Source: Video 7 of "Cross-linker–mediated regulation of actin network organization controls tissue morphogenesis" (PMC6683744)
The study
The authors examine cellularization, when plasma membrane furrows grow inward between the cortical nuclei of the syncytial embryo to make separate cells. An actomyosin network lies at the leading edge of the furrows (the cell base). They use optogenetics, mutants and protein knockdown to test what organises this network.

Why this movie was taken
To compare a control embryo (left) with an embryo lacking the gene bottleneck (bnk) and also depleted of Cheerio, the fly Filamin, an actin cross-linker (right). Cheerio is depleted with a nanobody that targets its YFP tag. Live confocal imaging; grey is Sqh::mCherry, a myosin-II probe. Upper panels: top view of the basal network; lower panels: sagittal sections, with the outer embryo surface at the top. Cyan marks nuclei, whose position was inferred from the lack of myosin-II signal, not from a nuclear marker. The gauge at upper left gives furrow ingression depth in µm. Printed clocks run from 0 to about 40 min and differ slightly between panels. Scale bars 20 µm; left and right are at different magnifications.

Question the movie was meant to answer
How do the myosin-II network, furrow depth and position relative to the nuclei change over time in each embryo, and do the two embryos differ?

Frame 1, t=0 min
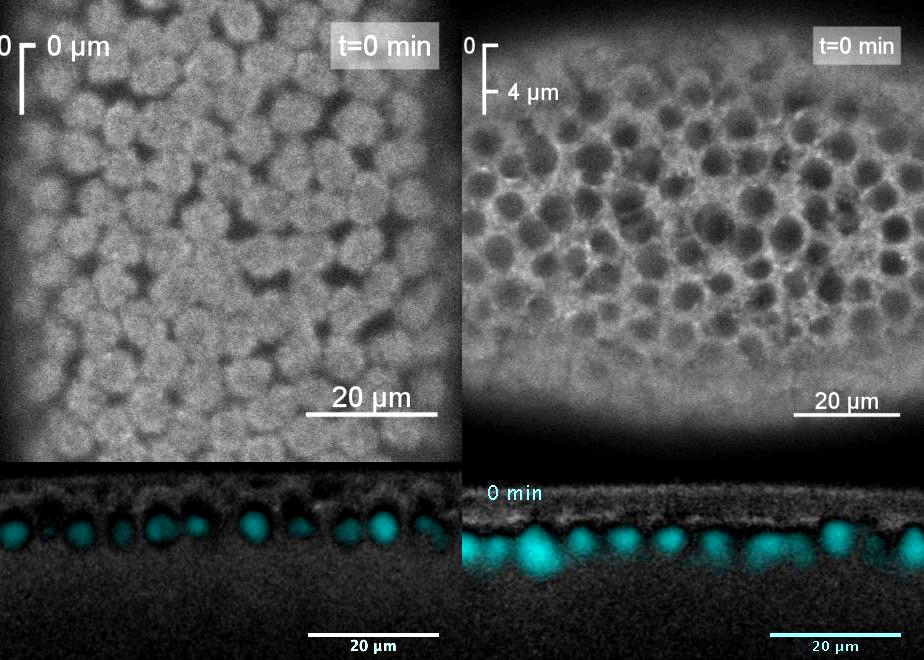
The early fly embryo is a syncytium, with nuclei lying in a single layer beneath a shared plasma membrane. During cellularization, the membrane furrows inward between the nuclei. Actin and myosin-II at the furrow tips link into one continuous network, normally hexagonal at first, which later remodels into contractile rings that close the cell bases. From earlier genetics, Bottleneck restrains premature constriction; without it, rings close early and can squeeze nuclei. Filamin cross-links actin, so removing both tests whether filament organisation, rather than myosin-II alone, keeps the network open until the furrows have passed the nuclei.

The control is at the very start (depth 0 µm). Sqh::mCherry is diffuse over rounded cortical domains, probably the cytoplasmic caps above individual nuclei. It has not gathered into lines between them, and in section small, round nuclei sit below a patchy cortical signal with no sharp front.

The double-deficient embryo begins at 4 µm, so its clock zero may not be the same stage. Its myosin-II already forms a coarse, punctate mesh around rounded openings of very uneven size instead of regular hexagons, and in section it forms a thin front just above the nuclei. The network therefore looks disordered early, but one frame cannot show that it is contracting.

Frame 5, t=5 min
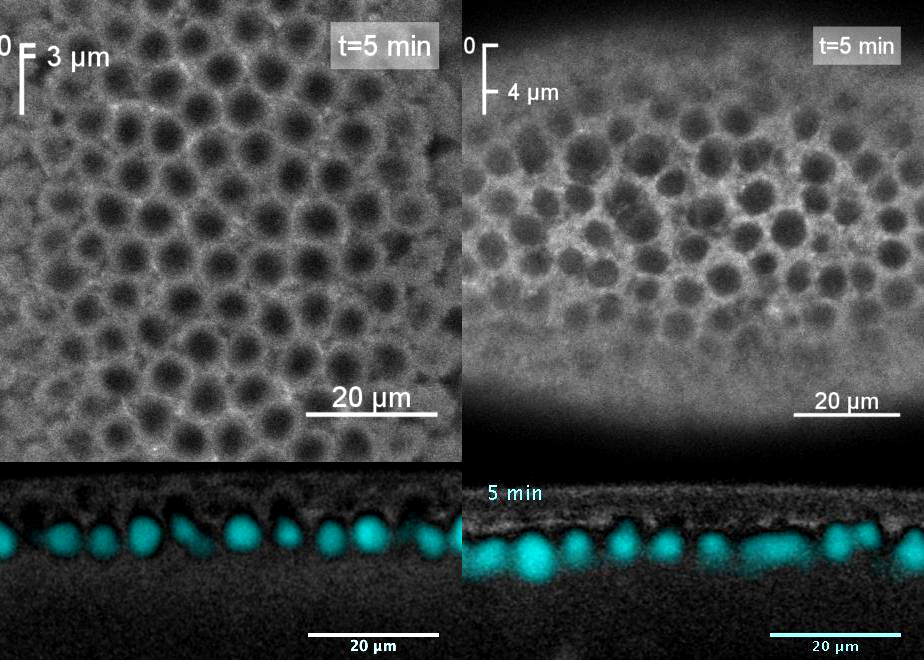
The control embryo is moving from separate cortical caps to a shared furrow front. Its caps first spread against one another and close the gaps between them, which probably gives neighbouring domains common borders where furrows can form. Ingression is slow at first (1 µm by 3 min), then reaches 3 µm by 5 min. As the viewing plane follows the front down, evenly spaced, myosin-free centres appear, most likely the tops of nuclei. Between them Sqh::mCherry is still mostly diffuse, with faint lines and puncta, so myosin-II is only beginning to assemble there. In section the nuclei look fuller, probably swelling after the last mitosis.

The double-deficient embryo stays at 4 µm, its front still just above the nuclei. Its mesh remains irregular and, if anything, less punctate, with no clear ring closure. Its dark "openings" may likewise be nuclei excluding myosin, so their uneven size, noted earlier, need not mean a disordered network.

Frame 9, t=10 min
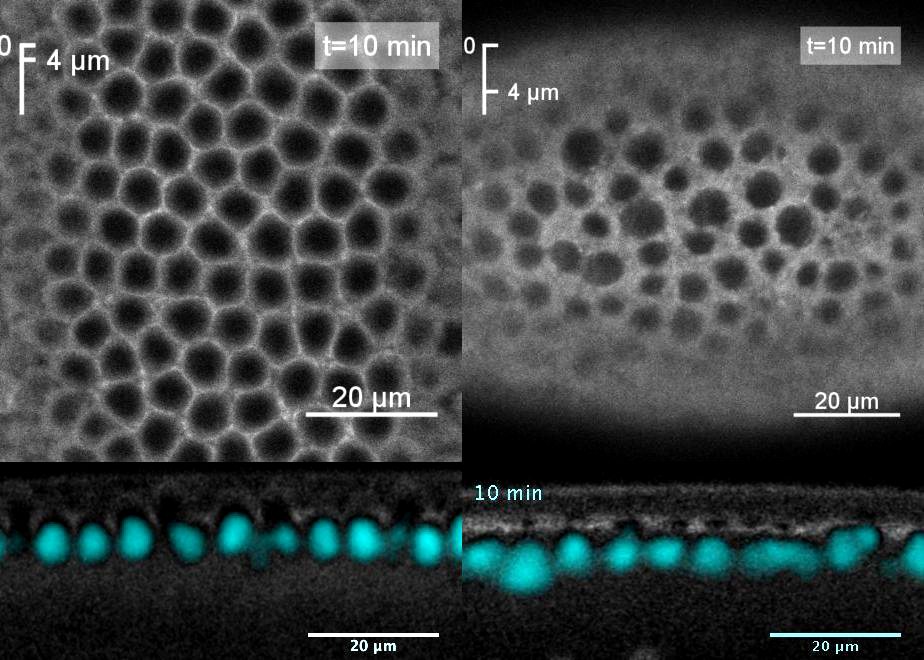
The control embryo has now assembled its basal network. Within about a minute its furrows reach 4 µm, then ingression stays slow while Sqh::mCherry gathers from diffuse cytoplasm into thin, nearly continuous lines shared by neighbouring domains. The myosin-free centres widen and become polygonal, many with five or six sides. Probably myosin-II is being recruited with actin to the furrow tips, and tension balanced across shared edges straightens them. In section, short myosin-rich tips begin to dip between the tops of the nuclei.

The double-deficient embryo is also at 4 µm, so the two can be compared at equal depth. Its myosin-II front brightens in section but stays above the nuclei. From above, myosin still fills broad, irregular spaces around rounded openings, without shared straight edges. This favours a real defect in network organisation, although the nuclei are themselves uneven and partly clumped, which could contribute. A few small openings fade, but ring closure cannot be told apart from nuclei leaving the viewing plane.

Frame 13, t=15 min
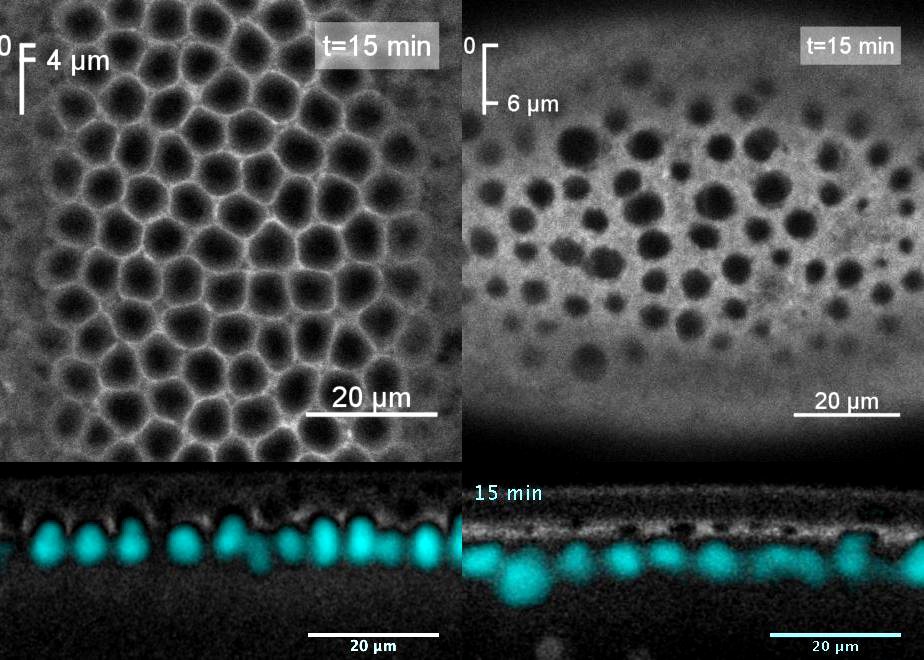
The control embryo is consolidating its network rather than deepening it. Its furrows stay at 4 µm, in the slow phase of cellularization, while Sqh::mCherry sharpens into brighter, thinner, nearly continuous edges around polygonal domains. Myosin-II is probably still loading onto the tips, with tension balanced across shared edges so that no ring closes. In section, the tips dip more clearly between the nuclei, which have grown taller, probably as part of their normal elongation.

The double-deficient embryo advances to 6 µm at about 12 min, so it now leads on depth, yet its front has not passed the nuclei. Front and nuclei both sit slightly deeper, so the nuclei may be moving or being pushed inward. The front in section contains small dark gaps above the nuclei. This weakens my earlier suggestion that the openings are simply nuclei; some are probably gaps in the network itself. From above they turn darker and crisper with the depth step, then many shrink slightly and stay round, consistent with early constriction but too modest to prove it.

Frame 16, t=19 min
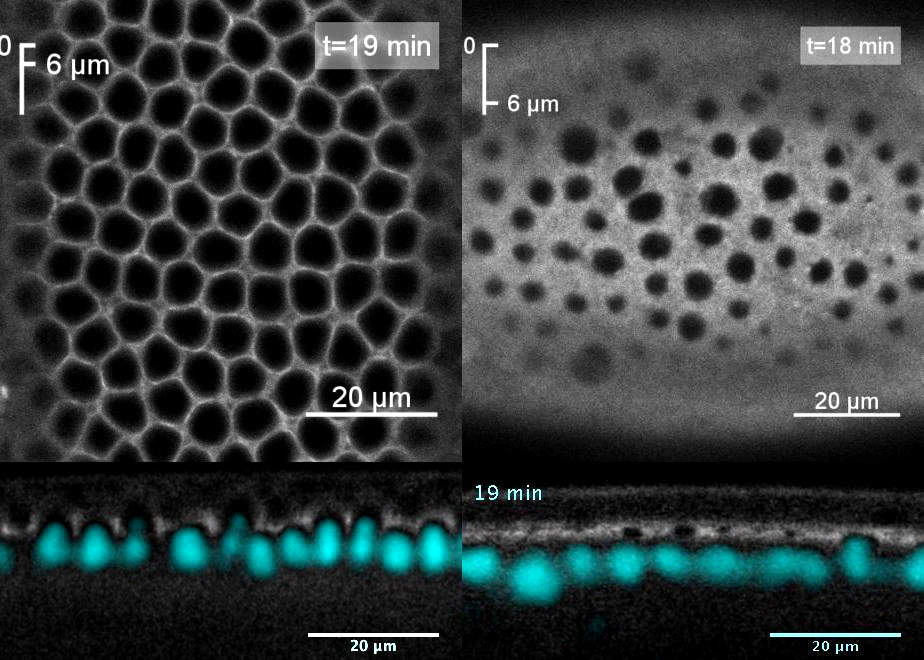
The control embryo's furrow front is starting to move down between its nuclei. It holds at 4 µm until about 18 min, then reads 6 µm at 19 min. In section the myosin-rich tips now sit beside the upper parts of some nuclei. From above the openings turn uniformly dark and crisp, probably because the network plane now cuts through nuclei rather than grazing their tops. Each nucleus keeps its own wide, polygonal opening, and Sqh::mCherry remains on shared edges, so the network is loaded with myosin yet not closing.

The double-deficient embryo stalls at 6 µm, now matching the control's depth, but its front still lies above the nuclei. The large, round openings persist, while several small ones shrink or fade, and fewer gaps interrupt the front in section. Because the depth is unchanged, this modestly strengthens the case for early closure, although focus drift is not excluded. Myosin between the openings stays broad and diffuse, without shared edges.

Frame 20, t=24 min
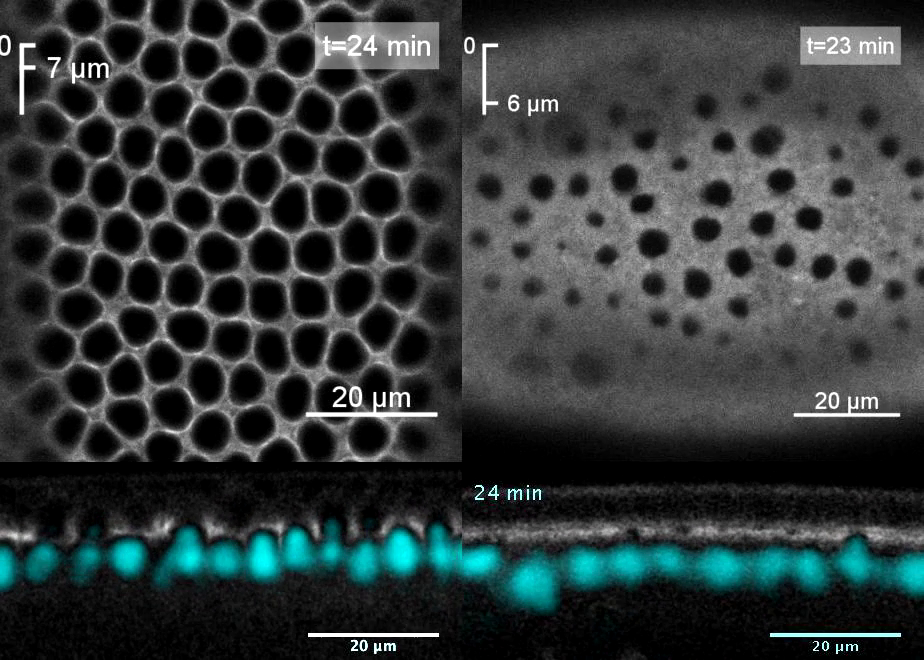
The control embryo is beginning to turn its shared network into separate rings. Its furrows stay at 6 µm until 23 min, then read 7 µm at 24 min, so ingression is still slow. The openings become rounder but keep their area, about 30 µm², and many gain their own thin rim of Sqh::mCherry, with dimmer myosin filling wider spaces at the corners. Some straight shared edges persist. Probably tension is shifting from edges linking neighbours to each cell's own rim, so the network changes shape before it closes; the myosin-rich tips remain beside the upper nuclei.

The double-deficient embryo closes more openings without advancing beyond 6 µm. Several central openings shrink while neighbours stay sharp, and small ones nearly vanish; in section the gaps fill, leaving an almost continuous front above the nuclei. This agreement between views strengthens the case for early closure, although blurring of a large peripheral opening probably reflects focus or curvature. The nuclei scarcely move, so the closing network may act as a lid that blocks furrow passage, but this is not proven.

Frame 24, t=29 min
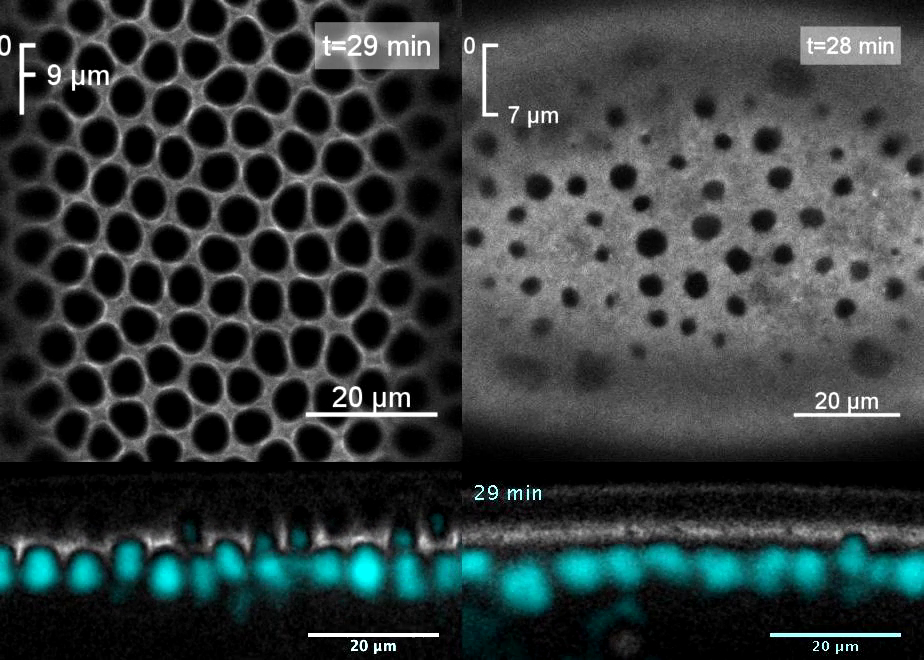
The control embryo's furrows are speeding up while their rings tighten a little. The front holds at 7 µm until 27 min, then reaches 9 µm by 29 min, probably marking the switch toward the fast phase of cellularization. Openings lose only about 4% of their area, leaving wider myosin-filled spaces between them. In section, flat, myosin-rich bases with upturned edges now sit deeper among the nuclear tops. Small pieces of the inferred nuclear signal lie above the front, but most of it is still below, where its lower edge reaches about 2 µm deeper than at 24 min. Nuclear elongation could explain this, or the descending front may push material ahead of it. Because the signal is only absence of myosin, the small pieces could be other myosin-poor cytoplasm and do not show that nuclei were pinched.

The double-deficient embryo falls behind. Its gauge reads 7 µm from 27 min, but its nearly continuous front does not move in section and has hardly advanced since about 19 min, so furrow growth has effectively stopped above scarcely moved nuclei. Several openings shrink or turn grey beside patchy myosin, while some large ones stay dark and nearly unchanged. Closure is therefore uneven and slow; greying alone may reflect the shifted viewing plane. The lid idea remains plausible, not proven.

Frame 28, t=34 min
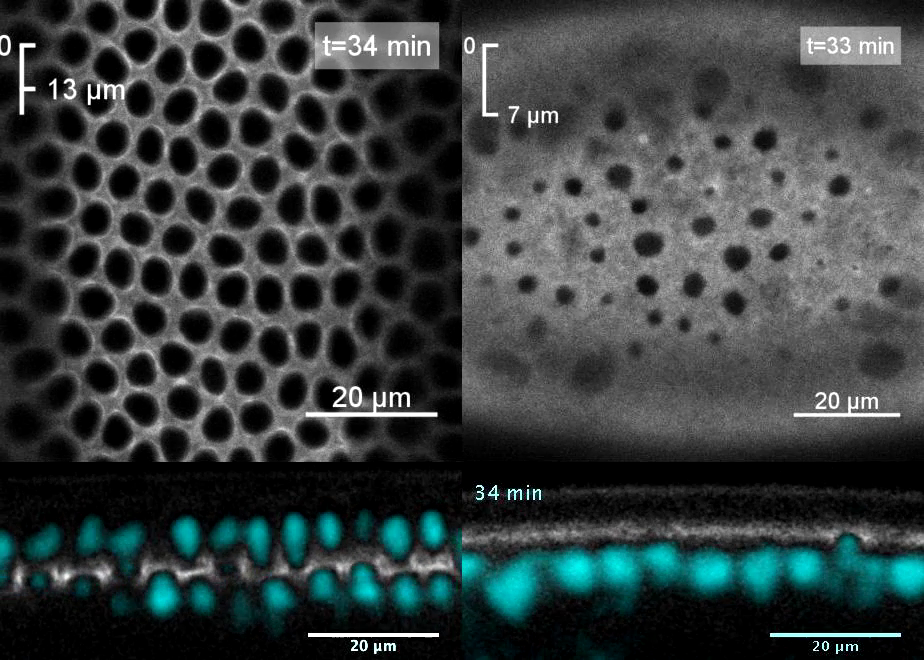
The control embryo is now in fast ingression, and its furrow front is crossing the nuclear layer. Depth goes from 9 to 13 µm, nearly all of it after 30 min. The inferred nuclear signal grows above the myosin-rich front and shrinks below it, with narrow bridges through some gaps, so the nuclei probably pass through open rings. This makes the small pieces seen at 29 min more likely to be nuclear tops than stray myosin-poor cytoplasm. The signal below is not simply being uncovered in place, however: its lower edge moves about 3 µm deeper as the front descends. Nuclei may be elongating or pushed ahead of the front, or some of the signal may be myosin-poor cytoplasm; bodies above and below cannot all be matched as single nuclei. The rings lose about a fifth of their area but stay open, probably because closure is paced to let the nuclei through.

The double-deficient embryo stays at 7 µm while several openings shrink sharply or vanish beside neighbours that remain crisp and large. At constant depth, this selective loss supports early, uneven closure. The losses cluster on one side of the field, near a margin where deeper nuclei are coming into view, so a tilted viewing plane may add to them. Its front still lies above the nuclei, with one narrow nuclear tip reaching into it. That fits the lid idea, but failed furrow growth could equally cause the stall.

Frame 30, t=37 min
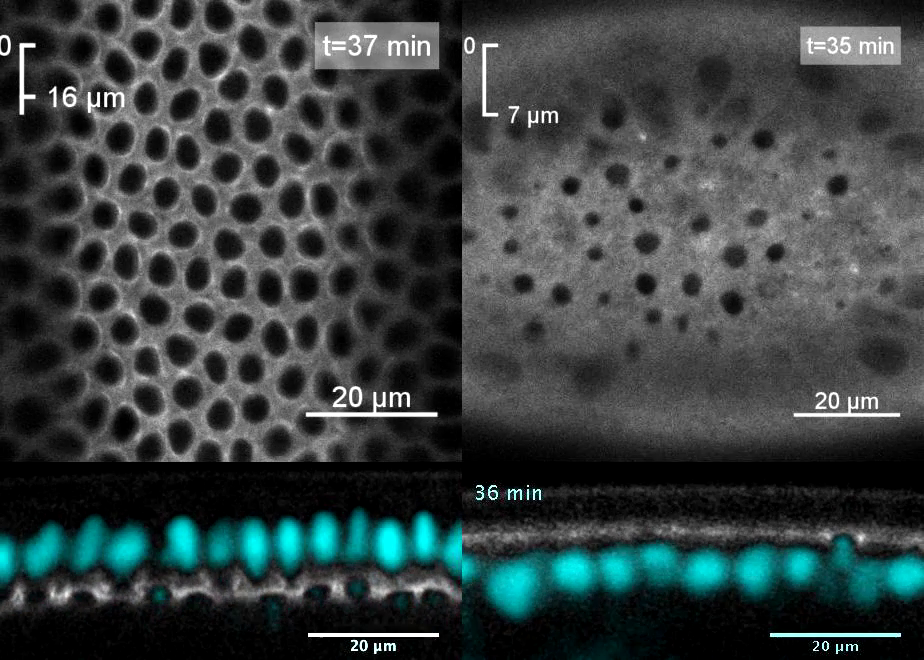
The control embryo has now carried its furrow front past the nuclei. Ingression stays fast, at about 1 µm per minute (13 to 16 µm), and almost all the inferred nuclear signal now forms one row of tall bodies above the myosin-rich front. Their tops move by less than 1 µm, so the nuclei are probably held near the surface while the front travels past. The signal below dwindles to small spots, but at 34 min it reached several micrometres deeper than the nuclear bottoms lie now. Either some nuclear ends were drawn up through the rings, or part of that signal was never nuclear. The remaining spots sit in or near ring openings and may be nuclear ends or just myosin-poor cytoplasm. In section the front becomes a row of small arches, and from above the rings lose about another fifth of their area but stay open. Full closure is therefore still to come, after nuclear passage.

The double-deficient embryo remains at 7 µm, less than half the control's depth, with its front still above the nuclei. A few more small openings fade, and most of the large, crisp central ones now shrink too, several by about a quarter in two minutes, so closure continues but is incomplete. The same narrow nuclear tip still reaches the front without passing further, which fits obstruction but does not rule out failed furrow growth.

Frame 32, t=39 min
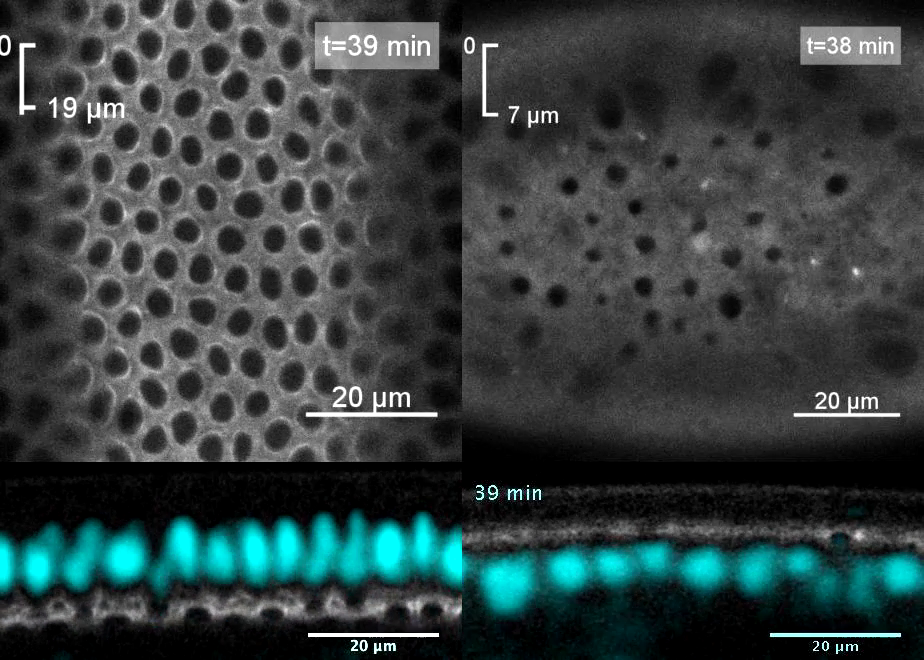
The control embryo is completing nuclear passage while its rings keep tightening. Furrows deepen from 16 to 18 and then 19 µm, still fast, and the myosin-rich front drops clear of nearly all nuclear bottoms. Nuclear tops stay put while the bottoms reach about 2 µm lower, consistent with continued elongation, though myosin-poor cytoplasm under the nuclei would look the same. The inferred nuclear signal in the front disappears, but myosin-free holes remain under the arches, so most of the earlier spots were probably the ring openings themselves. A faint tapering body appears above one of these holes, in a gap in the nuclear row; it may be a late nuclear end or just cytoplasm. The rings lose roughly another fifth of their area, leaving Sqh::mCherry to fill the wider spaces between them; final closure is not seen.

The double-deficient embryo stays at 7 µm, with its nuclei still below the front. Most openings persist, a few fade further, and myosin-II gathers into scattered bright puncta. Overall dimming makes the fading weaker evidence for closure. The nuclear tip at the front now looks separated from the body below, possibly by pinching, but the inferred signal may simply mark a myosin-poor opening. Early, uneven closure thus accompanies stalled ingression, without proving that it causes the stall.

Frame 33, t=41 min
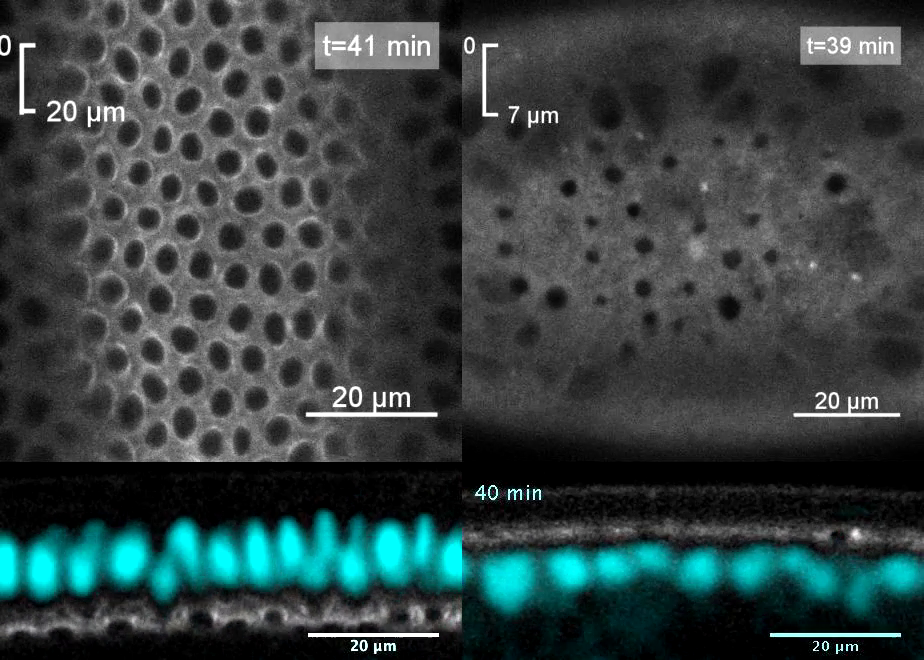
The control embryo finishes the interval with every sampled nucleus above the furrow front and its rings still open. Ingression continues at about 1 µm per minute, from 19 to 20 µm, with no clear slowing given the whole-micron gauge and rounded clock. The tapering body seen just above the front at 39 min is now rounder and stronger, but several neighbouring nuclei gain similar lobes at their bases, so a late-clearing nucleus is only one reading; elongating nuclear ends or myosin-poor cytoplasm are others. Openings lose about a tenth of their area from above, and the gaps between arches in section look narrower. Basal closure is therefore under way, but it remains incomplete.

The double-deficient embryo stays at 7 µm, with its continuous front above the nuclei. A few small openings fade further, and some of the larger ones also shrink while others persist, so closure remains uneven. The inferred nuclear signal in the front's small gap nearly disappears, leaving a dark hole beside a bright myosin punctum. This weakens the pinched-nucleus reading and favours a myosin-poor opening. The two embryos thus end with opposite front-to-nucleus arrangements: the control's network closes late, after passage, whereas the mutant's closed early and unevenly without passing the nuclei.

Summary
During cellularization, actomyosin at the furrow tips must stay open until the furrows pass the nuclei, then close the cell bases. In the control, myosin-II began diffuse in cortical caps (0 min) and gathered into shared polygonal edges by 10–15 min, while furrows paused at 4 µm. From about 24 min, openings rounded up and gained their own myosin rims without shrinking at first, probably as tension shifted from shared edges to individual rings. Ingression sped up after about 30 min; the front crossed the nuclear layer by 37 min (16 µm) and reached 20 µm at 41 min. Ring area fell by about half between 24 and 41 min, from 30 to 14 µm², but the rings were still open.

The bnk, Cheerio-deficient embryo was already at 4 µm at 0 min, with uneven, round openings. It never formed a regular polygonal network. Its front hardly advanced in section after about 19 min and stalled at 7 µm above the nuclei. Gaps in the front mostly filled between 15 and 24 min, and many openings shrank or vanished by 35–39 min. The network may have become a lid, but failed furrow growth could also explain the stall.

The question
The embryos clearly differ. The control network goes from polygons (15 min) to separate rings (24 min) that tighten mainly after 29 min, as depth rises from 0 to 20 µm and the front moves from above the nuclei to below them (37 and 41 min). The double-deficient network is irregular from 0 min, its openings close unevenly (15–39 min), and its front gains only 2–3 µm, staying above the nuclei throughout. In companion movies of the study, embryos lacking only bnk or only Cheerio reach 21 µm and 19 µm within about 45 min, so the arrest seems to need both losses. The movie answers the descriptive question clearly. It does not show why: it has one embryo per condition, unmatched starting stages and no membrane or true nuclear marker. Focus and curvature also limit the measurement of individual openings.

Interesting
1. Openings in the deficient embryo shrink without the sharp myosin rims seen in the control (23–35 min). A diffuse sheet may contract as a whole, or cytoplasm may fill the gaps. Confidence is low to moderate, because imaging conditions may differ. Local laser cuts and high-resolution actin and myosin-II imaging would test this.

2. Large openings persist beside vanishing ones, although many of them also shrink late (33–39 min). Losses cluster in one region, so closure may be controlled locally or the viewing plane may be tilted. Starting size, local myosin or nuclear blockage might decide the outcome. I am fairly sure of the unevenness, but not its cause. Tracking each opening in 3D with a nuclear marker would help, as would checking whether uneven nuclei precede the defect.

3. Control nuclear tops barely move from 34 to 41 min while the front passes, but the inferred signal below the front moves deeper with it from 24 to 34 min before vanishing. Nuclei may be anchored apically while their lower ends are pushed ahead and then slip up through the rings, or that lower signal may be partly myosin-poor cytoplasm. I am moderately sure of the steady tops and unsure of the rest. Histone imaging, with microtubules disrupted briefly, would separate these.

